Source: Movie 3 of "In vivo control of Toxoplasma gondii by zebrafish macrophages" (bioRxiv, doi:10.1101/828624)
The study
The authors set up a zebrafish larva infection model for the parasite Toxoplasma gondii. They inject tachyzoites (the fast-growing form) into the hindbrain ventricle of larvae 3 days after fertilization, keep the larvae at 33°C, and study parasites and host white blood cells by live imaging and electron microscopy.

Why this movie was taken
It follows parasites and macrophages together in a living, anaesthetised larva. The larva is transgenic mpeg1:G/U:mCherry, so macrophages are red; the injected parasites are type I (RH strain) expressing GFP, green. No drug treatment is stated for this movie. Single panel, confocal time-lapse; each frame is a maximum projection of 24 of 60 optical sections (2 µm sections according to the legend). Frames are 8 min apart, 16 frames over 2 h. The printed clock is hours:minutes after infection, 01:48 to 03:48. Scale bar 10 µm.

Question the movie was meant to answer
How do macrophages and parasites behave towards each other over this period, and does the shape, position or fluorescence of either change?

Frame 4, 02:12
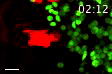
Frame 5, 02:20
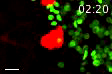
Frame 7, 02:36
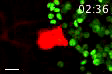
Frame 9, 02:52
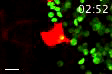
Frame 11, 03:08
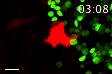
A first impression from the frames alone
Small GFP foci appear in the macrophage and go dark within about 16 minutes, in at least two rounds. Frames: a focus about 3 µm across appears at 02:20, brightens and shifts inward with the cell at 02:28, and is nearly gone at 02:36. A second bright focus at 02:52 is dim at 03:00 and lost by 03:08. Bright free parasites keep their GFP, and parasites under mCherry elsewhere stay visible. Established: EGFP dims in acid, and a parasite that invades actively normally sits in a vacuole that avoids lysosome fusion. Inference: type I RH parasites or fragments are being engulfed and quenched quickly, so at least some material does not end in a protective vacuole. The brightening before the loss is unexplained. It could be a change in orientation, a second object arriving, or the last step of entry.

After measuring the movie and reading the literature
Swallowed parasite material goes dark inside a macrophage
In one zebrafish macrophage, green parasite-derived spots appear twice and lose most of their glow in about 8 to 16 minutes; the authors marked this same event and read it as the macrophage destroying a parasite.

The tests that would settle this, z-stacks, a pH-stable marker and a lysosome probe, cannot be run on a projected two-colour movie. What follows concerns two pulses of green in one macrophage.

The first reader's observation is in the pixels. Green in the macrophage is near zero before contact. A focus of peak 154 lies inside the outline at 02:20, 211 at 02:28, 34 at 02:36, and nothing in the cell body at 02:44. A second reads 233 at 02:52, 74 at 03:00 and none at 03:08. The 'brightening' is mostly sharpening: the summed signal rises about 6%.

Both pulses (2 of 2) lost 75-88% of their summed signal in one 8-minute step. Outside the macrophage only 1 of 224 steps lost more than half of its peak, and 1 of 53 isolated spots more than half of its sum. Two parasites partly overlapped by macrophage red stayed bright, so contact alone does not hide them. Against this, untouched parasites also dim over the movie, one to near zero, and one outside spot did drop 84% in one step.

The foci, about 2.8 µm across, are smaller than most outside objects. They could be fragments or parasites seen end-on.

Did the object stay? The printed 02:36 panel has a dark-greenish gap in the red at the arrow. That suggests a dim body remained, but another dark speck lies in the same cell without any earlier focus, and the movie's red dip is small. I count it as weak support.

Uptake with loss of GFP is the best reading (about 75%). That acid did it, or that the material lacked a protective vacuole, was not tested in this cell; the authors' electron microscopy of other macrophages supports degradation in general.

This is the authors' own finding. The preprint says engulfment followed by GFP loss was frequent, cites this movie, and arrows these foci in Fig. 4A. The published version, PMC7390642, gives the same times and already argues that phagocytosed parasites formed no vacuole.

One detail differs. The published legend follows one parasite from 02:20 to 03:08, whereas green vanishes from the cell body at 02:44 and returns. A second uptake is plausible, because the process overlaps a bright parasite then. Yet both pulses sit within about 3 px of the same place in the cell, as one object changing depth would, and Movie 1 shows that depth can remove 81% of a dim parasite's signal in a single plane. I put two objects at about even odds. No other opened movie (0 of 2) can test a repeat.

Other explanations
1. One object moving in depth or rotating, dim at 02:36-02:44 and back at 02:52. For: offsets from the centroid agree within about 3 px across four frames, and the authors follow one parasite. Against: a 24-slice projection must lose the object altogether, and an overlap at the process tip at 02:44 offers a source for a second object. About 30%.

2. Parasites above or below the macrophage. For: no z information. Against: the first focus moves with the cell, and two overlapped parasites elsewhere stay bright. About 12%.

3. Bleaching or GFP loss of dying parasites. For: free objects fade slowly, and one outside spot lost 84% in a frame. Against: rare (1 of 53). About 8% as the sole cause.

4. Compression or display artefact. Against: the foci are in Fig. 4A, and a subsampling simulation did not shrink discs. Under 3%.

5. Active invasion into a vacuole with GFP kept. Against: GFP is lost in 2 of 2. Under 5% for these foci.

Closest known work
Nearest, opened: PMC7390642 (Yoshida et al. 2020, Dis Model Mech; passages read; its figures not seen). It is the published version of the same study; its Fig. 5A legend matches this movie's times and acquisition. Same: a parasite phagocytosed at 2 h 20 min loses its green by 3 h 8 min, with a new phagocytosis event at 3 h to 3 h 8 min. It also says phagocytosed tachyzoites had no host mitochondrial association, suggesting no vacuole formed, which is the first reader's inference. Differs: it follows one parasite across 02:20 to 03:08, while the pixels show two pulses with a dark gap.

Left as new: only that gap and the one-frame speed of each loss, in one cell.

Not opened beyond the search opening: PMC12444860 (a host PI3K reporter that fades and returns on zebrafish neutrophil phagosomes; different reporter and cell); PMC10456865 and PMC6002608 (macrophage phagosome acidification).

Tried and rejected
- Colour subsampling as the cause of small focus size: simulated, no shrinkage.
- Bleaching as the cause: present but slow; 1 of 224 and 1 of 53 outside steps exceed half.
- Masking by saturated red: 0 of 2 overlapped parasites vanished; overlap was partial, so this is a limited test.
- Dark gap as firm proof that the object stayed: downgraded after finding other specks and dips.
- Position as proof of two objects: came out against.
- Dim patch beside the focus at 02:52 as residue of the first object: a faint patch also lies beside the 02:28 focus, so undecided.
- Loss from frame 10 to 11 (88%): the search box may catch neighbours, so not used.
- Movie 1 as a clean negative: weakened by an 81% one-frame drop.
- Third round at 03:16: too dim and crowded to claim.
- Literature searches on quenching after uptake: nothing closer than the authors' own paper.

